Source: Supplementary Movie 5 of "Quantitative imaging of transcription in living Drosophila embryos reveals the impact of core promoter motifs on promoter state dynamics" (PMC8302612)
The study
The authors place different 100 bp core promoters, natural or mutated, in the same reporter gene at the same genomic site. They film nascent RNA in living embryos to ask how promoter sequence affects when and how transcription occurs.

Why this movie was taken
It is the example for the unmutated kruppel (kr) core promoter, driven by a minimal snail enhancer (label snaE<kr) and followed by 24 MS2 repeats and the yellow reporter. Nuclei are red (His2Av-RFP, a histone). MCP-GFP (green) binds the MS2 loops in new RNA, so a transcription site can appear as a green spot. The view is the ventral side, centred on the presumptive ventral midline. It is one panel, representing nuclear cycle 14 and beginning at mitosis. Stacks of 30 planes, 0.5 µm apart, were taken every 3.86 s; the printed clock (h:min:s) runs from 00:00:00 to 00:54:33. How the planes were combined is not stated for this movie, and there is no scale bar.

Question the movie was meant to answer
Do transcription spots appear in the nuclei with this promoter, and if so when, in how many nuclei, and how does their brightness vary over time?

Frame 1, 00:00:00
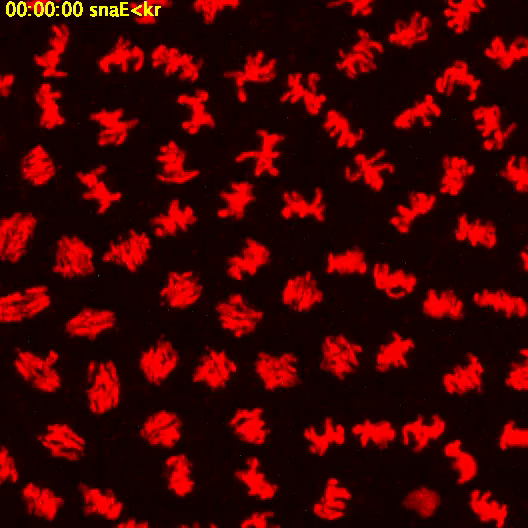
This is a Drosophila embryo while it is still a syncytium: nuclei share one cytoplasm just beneath the surface and divide nearly in step. The divisions before cycle 14 are fast, and cycle 14 brings a long interphase, cellularization and the main wave of zygotic transcription. Ventrally, Dorsal and Twist normally activate the snail enhancer in the future mesoderm. Here that enhancer drives the kr core promoter, the short region where general transcription factors and RNA polymerase II assemble. Each new transcript carries MS2 loops that bind MCP-GFP, so a nuclear spot would report nascent RNA held at the reporter, its brightness scaling roughly with the number of loop-bearing transcripts there.

The nuclei are now in the mitosis that leads into cycle 14. His2Av-RFP marks condensed chromosomes, many in compact masses with projecting arms, as in prometaphase or metaphase. Others form looser bundles of parallel strands, probably early anaphase, though a single frame cannot exclude an earlier stage. This regional difference fits a mitotic wave. No convincing MCP-GFP spot is visible, as expected when condensed chromatin excludes much of the transcription machinery and mitosis aborts nascent transcripts. The reporter therefore begins essentially silent, and the question is how soon each daughter nucleus starts it.

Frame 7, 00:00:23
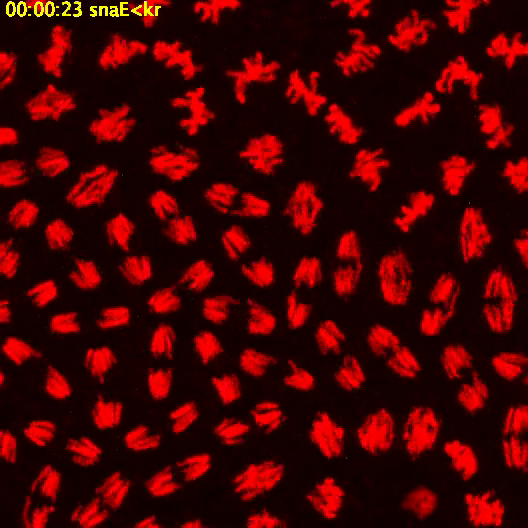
The nuclei are entering anaphase as a wave. Those that held loose parallel bundles at the start have split into paired daughter chromosome sets, which confirms the early-anaphase reading. Compact neighbours followed within seconds, while nuclei farthest from the leading region still hold condensed, unseparated chromosomes. In each splitting pair, His2Av-RFP-marked arms trail toward the midzone, as expected when kinetochores are pulled poleward first, and a few strands briefly bridge the gap. Underneath, APC/C has probably triggered separase to cut cohesin. In other work on syncytial embryos, waves of Cdk1 activity coordinate such timing through the shared cytoplasm.

Both daughters stay in view, so the spindles lie roughly parallel to the surface, keeping new nuclei cortical. One dim, diffuse nucleus does not join in and may be abnormal.

No persistent MCP-GFP spot appears. Because nuclei exit mitosis at different times, each one's reporter delay should be timed from its own anaphase.

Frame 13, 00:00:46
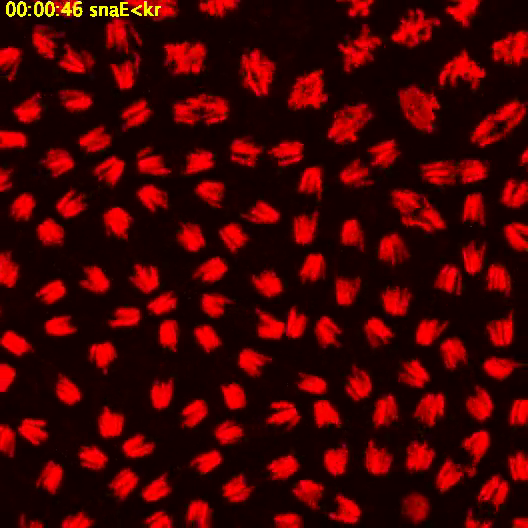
The anaphase wave has now crossed most of the field, and only the farthest group of nuclei still holds unseparated chromosomes, some just beginning to split. Separation is fast once triggered: three neighbouring nuclei that were single masses 23 s ago are now clearly parted daughter sets, with most of the movement complete within about 15 s. This fits abrupt, switch-like cohesin cleavage spreading from region to region, followed by spindle forces pulling chromosomes poleward and probably pushing the poles apart.

In the earliest pairs, the daughters now move little and their His2Av-RFP-marked arms are gathering into shorter wedges, suggesting late anaphase. Some daughters from different mothers lie almost side by side, so the doubled population is not yet evenly spaced; in other syncytial embryos, microtubule asters help restore spacing.

The dim, round nucleus still does not divide, supporting an abnormality. No persistent MCP-GFP spot is visible, consistent with chromatin that remains condensed.

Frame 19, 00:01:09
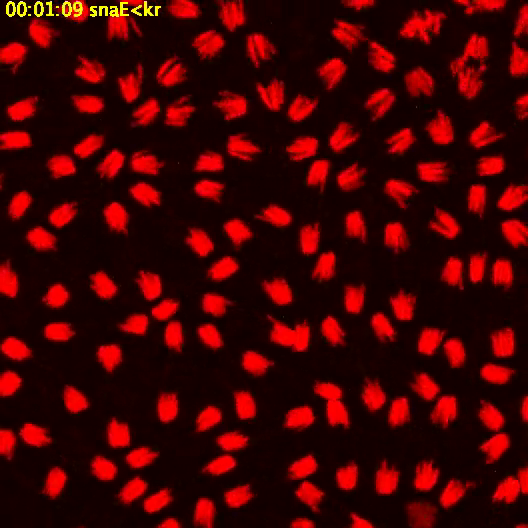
The mitotic wave is almost finished: of the last unseparated group, one mother nucleus still holds condensed, undivided chromosomes, while its neighbour is just splitting. Most others have parted within this interval.

Across the rest of the field, daughters are moving from anaphase toward telophase. Their His2Av-RFP-marked arms are drawing in, leaving shorter, denser wedges that still point toward the midzone. In one pair, ragged chromatin that bridged the gap cleared within about 15 s, so those late-trailing arms resolved rather than leaving a persistent bridge. Spindle elongation has probably helped press some daughters of different mothers together; two such pairs now touch, and spacing has not recovered.

The dim, round nucleus has faded and become more diffuse without dividing. It may be sinking from the cortex, as damaged nuclei do in other syncytial embryos, or its histone may be dispersing.

No persistent MCP-GFP spot appears; chromatin has not yet decondensed.

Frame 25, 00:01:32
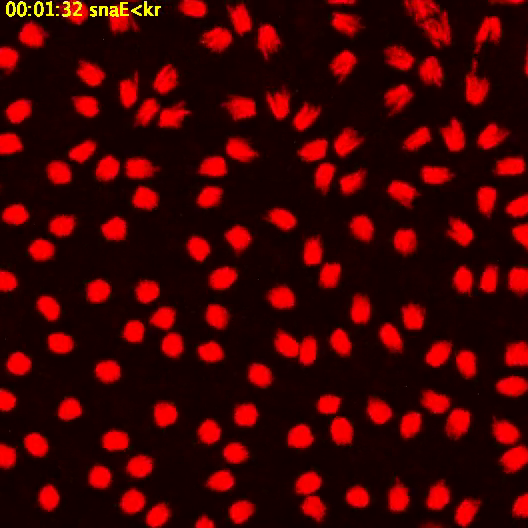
The last mother nucleus has now entered anaphase, its condensed mass splitting into parallel His2Av-RFP-marked strands. Every clearly visible nucleus except the abnormal one has therefore begun or finished chromosome separation. Its neighbour has parted fully, but a thin, beaded strand of chromatin still joins the daughters, probably long arms that have yet to disentangle.

The earliest dividers are moving into telophase: their trailing arms have drawn in and the wedges have become smooth, compact ovals. Later dividers keep ragged ends, so rounding follows the same regional order as anaphase. Nuclear envelopes are probably reforming as Cdk1 activity falls, but they are unlabelled here.

Spacing is starting to recover, since both touching pairs have separated. Nuclei on opposite sides of the field also drift apart, fitting the cytoplasmic flows seen after mitotic waves in other embryos. This drift carries the dim nucleus out of view, so its disappearance cannot be taken as sinking.

No persistent MCP-GFP spot is visible; the chromatin remains compact.

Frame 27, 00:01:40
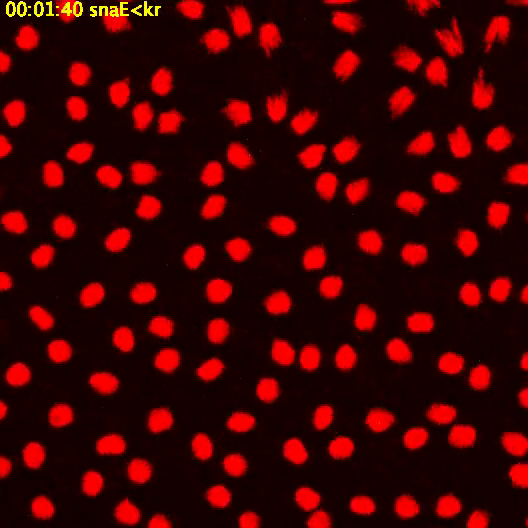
Chromosome separation is now complete in every nucleus that can be followed. The last mother has parted into two daughter sets whose His2Av-RFP-marked arms still trail as long strands. In the neighbouring pair, the beaded strand has broken or been drawn in within 8 s, leaving only pointed tails, so the late arms disentangled rather than forming a lasting bridge. Topoisomerase II and condensin probably help clear such links.

Among later dividers, the ragged wedges have quickly become smooth ovals. Several that were elongated along their tails are now broader in another direction, fitting arms folding into the main mass as chromatin compacts in telophase.

Spacing also improves: closely set daughters of different mothers have moved apart, probably through microtubule asters, while the outward cytoplasmic drift carries some nuclei toward the edges.

Isolated faint specks do not persist, so no reporter activity is evident; nuclei have not swollen or decondensed into interphase.

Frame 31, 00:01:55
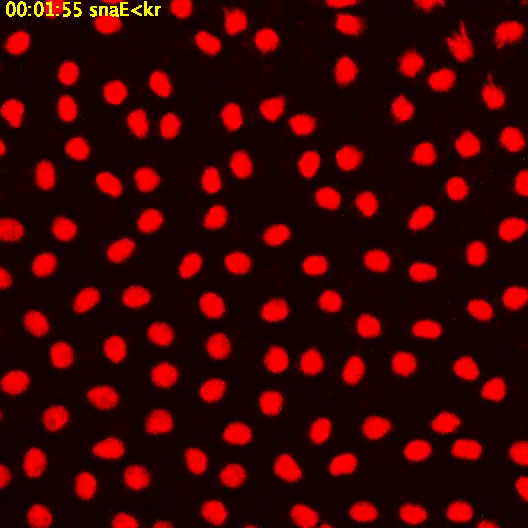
The earliest-dividing nuclei are starting to leave telophase and loosen their chromatin. On the side where the wave began, several daughters have turned from uniformly dense ovals into mottled ones with dimmer patches in the His2Av-RFP signal, hinted at 8 s earlier and now clearer. This is the first sign of decondensation, probably as falling Cdk1 activity lets phosphatases reverse mitotic histone and condensin modifications and nuclear envelopes reform. The patches may be gaps opening between chromosomes.

Elsewhere, nuclei follow in the order they divided. Those in mid-field are smooth and still dense, and most ragged wedges behind them have rounded within 15 s. Only a few of the last dividers keep pointed arms, and these are shortening. Sister nuclei therefore enter interphase at staggered times.

Nuclei still drift outward toward the edges, so the post-mitotic cytoplasmic flow continues. No persistent MCP-GFP spot is visible, even in the mottled nuclei, so the kr reporter shows no detectable nascent RNA yet.

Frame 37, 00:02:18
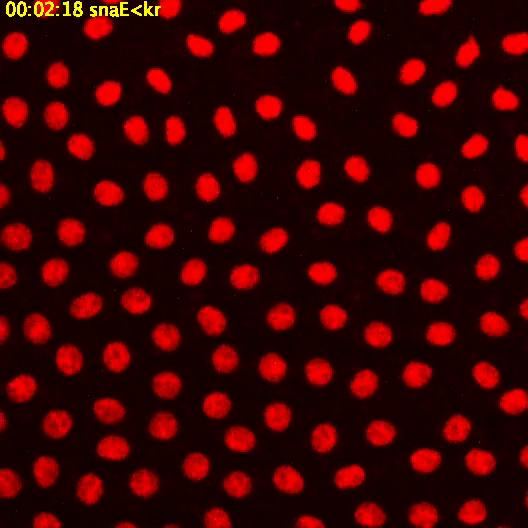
The nuclei are opening their chromatin in a wave that follows the order of division. The mottling first seen in the earliest dividers has reached mid-field and beyond. Where decondensation is most advanced, nuclei have become rounder and somewhat larger, and their His2Av-RFP signal is dimmer, probably because the same histone is spreading through a swelling volume. Swelling fits a resealed nuclear envelope resuming import, which would also restore transcription factors and polymerase, though neither is visible here.

The last dividers are about 45 s behind: their ragged arms have folded into smooth, dense ovals, with a short tail still on one or two. That fits each nucleus running a similar timetable from its own anaphase.

Spacing is more even, while many later-dividing nuclei drift toward the side that divided first.

One or two faint pinpoints lie inside nuclei, but they are too weak to call MCP-GFP spots. Even nuclei about two minutes past anaphase onset show no clear reporter RNA, so visible chromatin loosening comes before detectable transcription.

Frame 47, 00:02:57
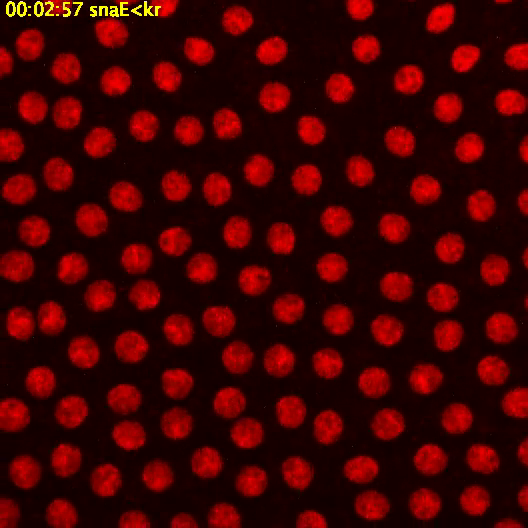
The whole nuclear population is now moving into early interphase. Decondensation has reached almost every nucleus, including the last dividers, whose remaining tails have been absorbed. Nuclei that were ovals 39 s ago have become rounder and noticeably wider, while their His2Av-RFP signal has dimmed and broken into bright and dark patches. That fits chromosomes unfolding inside envelopes that swell through renewed nuclear import. Brighter patches are probably still-compact chromatin; the gaps could include regions where nucleoli will form. The latest nuclei remain smaller and denser, so the mitotic wave's timing survives, though the contrast across the field has narrowed.

The cytoplasmic flow is also reversing: nuclei on the early-dividing side move back inward and others follow them into view, probably as the cortex relaxes after mitosis.

No MCP-GFP spot persists; faint pinpoints come and go between frames. The kr reporter thus stays undetectable even in well-opened nuclei. Polymerase recruitment, or time to transcribe enough MS2 loops, could account for this lag.

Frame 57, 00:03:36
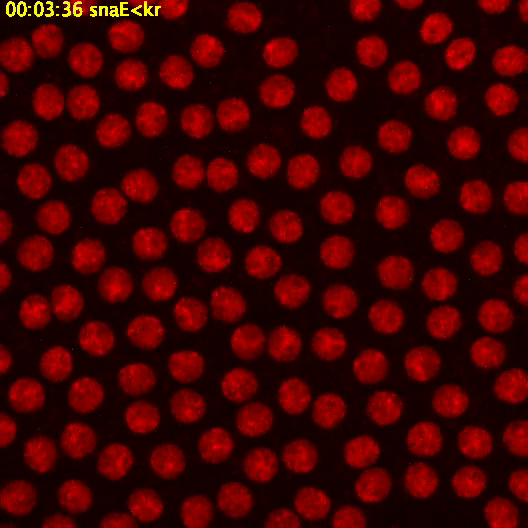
The nuclei are still swelling into interphase. Most are rounder and roughly a tenth wider than 39 s ago, while their His2Av-RFP signal has dimmed and become more finely mottled. Because size and dimming change together, dilution of histone through a growing volume explains this better than bleaching alone. Renewed import and further chromosome unfolding are probably driving it. The latest dividers have begun to catch up, but a few remain smaller and denser, so the mitotic timing is not yet erased.

The cortex is now contracting back. Nuclei on the early-dividing side travel about half a nuclear diameter toward the late-dividing side, whose nuclei shift only about a tenth of a diameter in the same direction, so the sheet is compressed between them. The two lateral edges also close in. This extends the reversal and undoes some of the post-mitotic spreading, probably through cortical and cytoplasmic recoil; in other syncytial embryos collective nuclear displacements likewise follow anaphase and relax slowly (PMC3813724).

More pinpoints dot the nuclei, but none holds its place and brightness clearly enough to call an MCP-GFP spot. About two to three and a half minutes after anaphase, the kr reporter remains undetectable.

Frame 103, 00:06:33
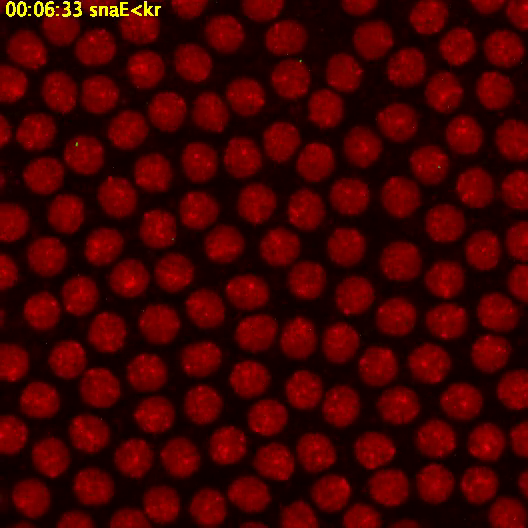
The first nuclei have now switched on the reporter. Four carry a persistent MCP-GFP spot: two are clear and two weaker. The brightest appeared at about 00:06:00 and the others within the following half minute, so these are probably genuine nascent RNA; nearly all other nuclei remain silent. That puts the earliest onset about five and a half minutes after anaphase in these nuclei. Because the MS2 repeats lie near the start of the transcript and *Drosophila* polymerase typically covers 2-3 kb/min, elongation probably accounts for a minute or less of this delay. Activator binding, enhancer-promoter communication or polymerase initiation more likely sets it, with chance spreading onset among nuclei.

Nuclei widened by about another tenth, mostly in the first half of the interval, and their sizes are now nearly matched across the field. His2Av-RFP has dimmed overall while small, bright foci stand out, probably compact heterochromatin clusters within opened chromatin. The cortical recoil has largely settled, leaving nuclei more evenly spaced.

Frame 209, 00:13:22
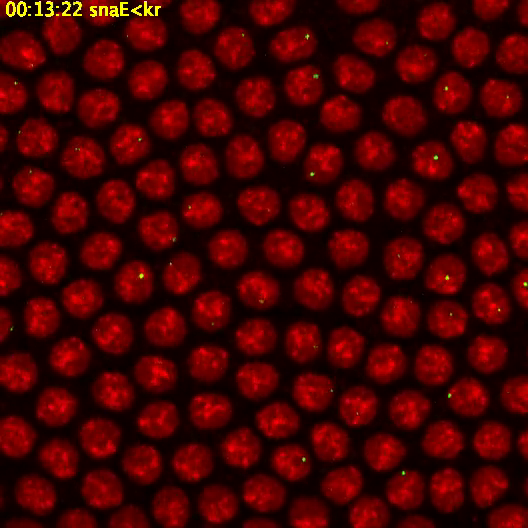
The nuclei are switching on the kr reporter one at a time rather than as a cohort. Nuclei with a persistent MCP-GFP spot have risen from four to about 35, roughly a third of those that can be followed, and about 20 are strong; most nuclei are still silent. Of the two weaker spots at 00:06:33, one strengthened within about half a minute and stayed bright, while the other was lost for about a minute and then returned at high output. Neighbours can differ by minutes despite near-simultaneous division, pointing to a slow, probabilistic step at each locus, such as activator engagement or preinitiation complex assembly. Position may also matter, since one large group contains few spots.

Output fluctuates after onset. One of the first active nuclei stayed bright for several minutes, then dropped to less than half its strength within the last minute or so, while others stayed bright. Fading fits fewer new initiations as finished transcripts leave, suggesting bursting.

His2Av-RFP has resolved into coarse bright clusters and darker gaps, probably heterochromatin compacting during cycle 14. Active and silent nuclei share this texture, so it does not by itself predict reporter onset.

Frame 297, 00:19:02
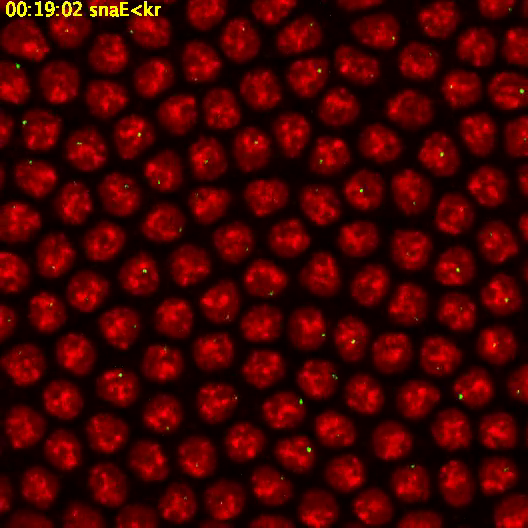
The nuclei are still joining transcription one by one, while loci already active switch between strong and weak output. About 65 of the 110 or so nuclei that can be followed now carry a persistent MCP-GFP spot, nearly 60%, and about 35 are strong. Two-thirds have fired at least once. The sparse group has gained some spots, mostly faint, so position seems to affect the chance or strength of firing rather than forbid it.

One locus near the middle went from undetected to bright within about two minutes and has stayed bright. An early activator a few nuclei away dimmed sharply by about 00:15:10, remained weak for about two minutes, then regained full brightness by 00:18:00. This recovery strengthens the bursting reading: the promoter probably loses and regains efficient initiation while its enhancer remains competent. Others stay bright with brief dips. One rim spot repeatedly resolves into two points and merges again within seconds, as expected if replicated sister loci separate and rejoin, though movement between planes could mimic this.

His2Av-RFP clusters have coarsened and nuclei look more angular, fitting continued cycle 14 chromatin compaction.

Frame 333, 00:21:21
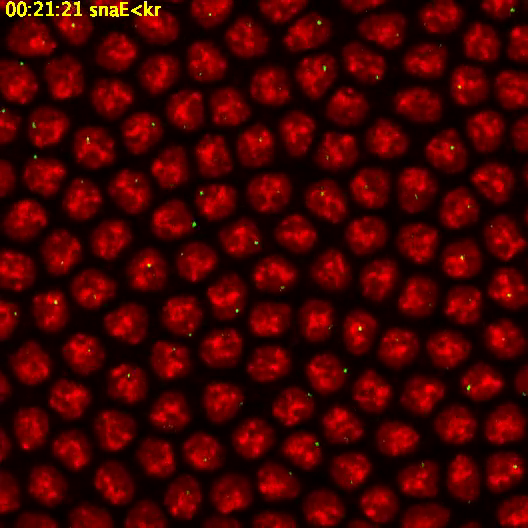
The loci are exchanging high and low output. Nuclei with a detectable MCP-GFP spot have crept up to about 75 of 110, but the number of strong ones is unchanged at about 37, and some of the strongest are different nuclei. In the central field, several neighbouring nuclei whose spots were faint at 00:19:02 now transcribe more strongly, while another early bright locus a few nuclei away has faded to a trace and others have dimmed. Such opposite changes argue against bleaching or a falling global activator. They fit each promoter separately gaining and losing efficient polymerase initiation, probably with the enhancer still occupied. Some loci stay bright throughout, so bursts may overlap when initiation is frequent.

The rim spot that looked double became single, was briefly drawn out again about half a minute later, then settled into one brighter spot. This could be sister loci moving apart and together, but not lasting separation; movement between planes remains possible.

The sparse group still has few strong spots, and chromatin texture shows no clear new change.

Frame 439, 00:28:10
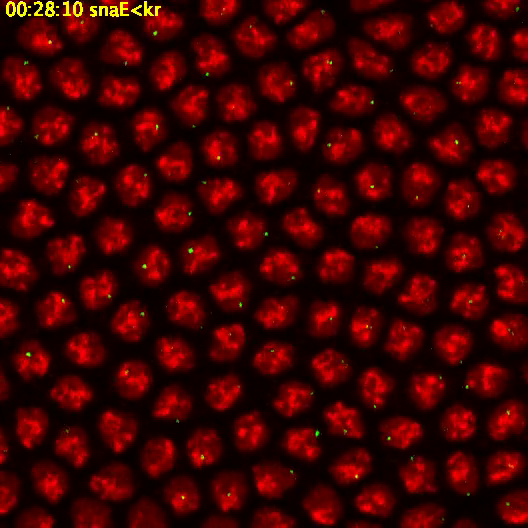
The nuclei are still being recruited, so the kr promoter has not reached a fixed set of active loci almost 28 min after anaphase. About 80 of 110 nuclei now carry a persistent MCP-GFP spot, over 70%, and about 55 are strong. About 90% of the nuclei followed from early on have fired at least once, including several where activity was sparse, which favours delayed firing over exclusion. Only a small minority has stayed dark throughout.

Individual loci follow different courses. In the central field, one locus turned on within 70 s, peaked near 00:23:40, then weakened and partly recovered. A close neighbour, faint at first, strengthened over several minutes, with a brief dip. An early activator had dimmed by 00:24:42 and was bright again by 00:28:10. Such staggered courses suggest polymerase initiation rates change locally, probably while activators remain available.

The nuclei have narrowed by somewhat under a tenth and look more lobed, with coarser His2Av-RFP clusters, consistent with cellularization, when nuclei elongate inward in other embryos.

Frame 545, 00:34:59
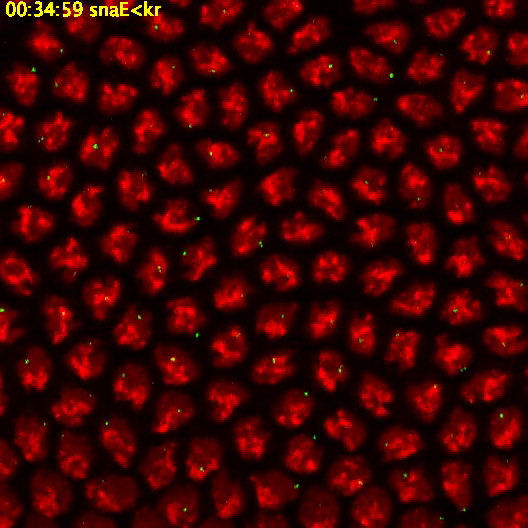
The population is close to fully recruited, while individual loci keep changing output. About 80% of the nuclei that can be followed now show a persistent MCP-GFP spot, but the strong ones have not increased, at about 53, and only a few per cent of nuclei have fired for the first time in this interval. In one cluster of neighbours, nuclei with faint or no reporter signal at 00:28:10 gained clear spots within about 70 s and stayed active, with dips, to 00:34:59. Elsewhere loci faded to a trace. Active periods therefore range from a few minutes to the whole interval, probably because each promoter slows and resumes efficient initiation independently.

Several of the strongest spots at 00:28:10 are now weaker, including early central activators, so added active nuclei do not raise total output.

Narrowing is now uneven. Nuclei in most of the field became slightly narrower, with ragged, indented His2Av-RFP outlines, consistent with continued cellularization and chromatin clustering. Along one edge they became wider, rounder and dimmer, probably because the curved epithelium is sampled there at a different depth. Some spots sit just beyond the bright chromatin, probably where histone signal is sparse at the nuclear periphery or at another depth. No ventral furrow is evident.

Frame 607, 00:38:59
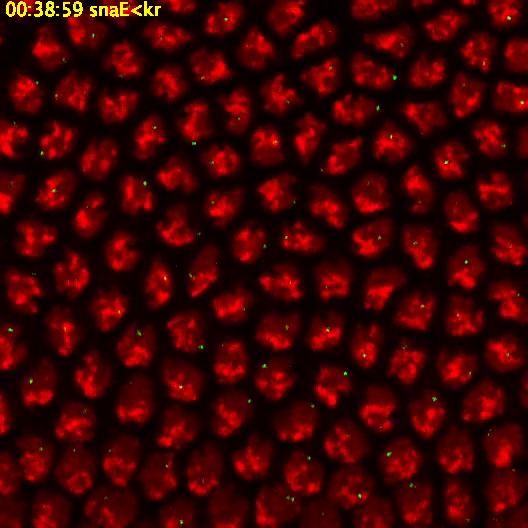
The loci keep fluctuating between strong and weak transcription, with almost no net recruitment: about 80 of 110 nuclei carry a detectable MCP-GFP spot and about 50 are strong, as gains offset losses. One nucleus was strong by 00:35:38, almost undetectable by 00:36:17, recovered by 00:38:20 and vanished again by 00:38:59, while other loci stayed bright for most of the interval. This mixture fits promoters changing initiation independently, probably with activators still available. The summed spot signal across the field did not fall at 00:36:17, which argues against a focus change as the cause of that dip. Such near-complete losses are a minority: once on, a typical locus stays detectable most of the time and mainly varies in strength.

Many nuclei hold bright His2Av-RFP clusters toward one side and dimmer chromatin opposite. Several spots lie in that dimmer zone, supporting reporter activity away from compact heterochromatin, though depth could confuse this. The nuclei drift mostly in one direction, farther at one edge, without converging on the midline, so ventral furrow formation is not yet evident.

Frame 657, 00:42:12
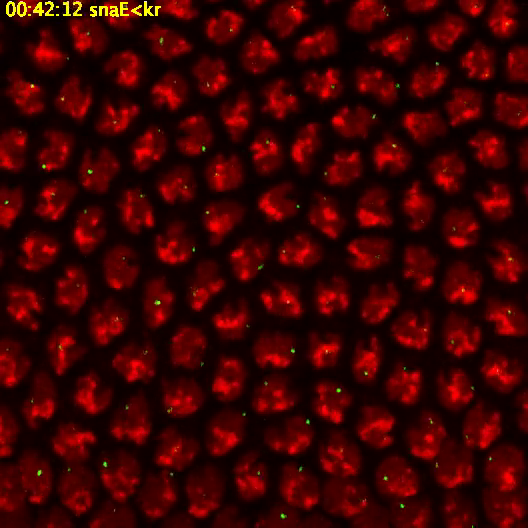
The loci keep trading output, with no clear new net recruitment: about 80 nuclei still carry a detectable MCP-GFP spot and about 50 are strong, but many are not the ones that were bright at 00:38:59. One nearly complete burst is visible. A nucleus with only a trace of signal brightened by 00:39:30, stayed up until about 00:41:10, and was faint again by 00:41:41. Elsewhere, several nuclei that were dark or nearly so at 00:38:59 gained bright spots and kept them, while others weakened. These opposite courses weigh against focus or a global activator change as the main cause. The roughly two-minute burst probably reflects a short run of polymerase initiations, its decay including transcripts finishing and leaving; most other loci stay detectable for much longer.

His2Av-RFP remains clustered, and many nuclei now show a wider, dim body beside the bright clusters, so they are no longer narrowing in this view. The nuclei drift steadily in the same direction, without clear convergence on the midline, so furrowing is still not evident.

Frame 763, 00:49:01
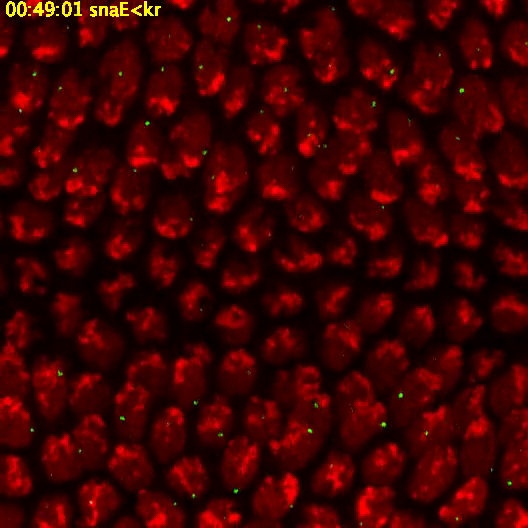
The epithelium has probably begun forming the ventral furrow. Spacing was still nearly regular at 00:45:32, but by 00:46:50 nuclei were tilting and one flank had started moving toward the midline; nuclei on both flanks have since lengthened and overlapped. Their bright His2Av-RFP clusters face the midline from both sides. In other embryos, pericentromeric heterochromatin is apical at this stage (PMC8116211), so this mirror-image pattern fits apical ends leaning inward as mesoderm cells constrict through actomyosin, probably under Twist and Snail control. Along the midline, nuclei look smaller, perhaps because they are viewed end-on or sinking.

The loci on both flanks keep transcribing, and about 45 to 50 detectable MCP-GFP spots remain, roughly 35 of them strong. The midline band lost nearly all its strong spots between about 00:45:10 and 00:47:44, while its nuclei were still all in view and had only slightly dimmed. Loci there may be shutting off, but if the reporter lies more basally than the heterochromatin, sinking nuclei would also hide it first.

The one-sided clusters noted at 00:38:59 may therefore partly reflect apical–basal polarity, which weakens the inference that spots avoid heterochromatin.

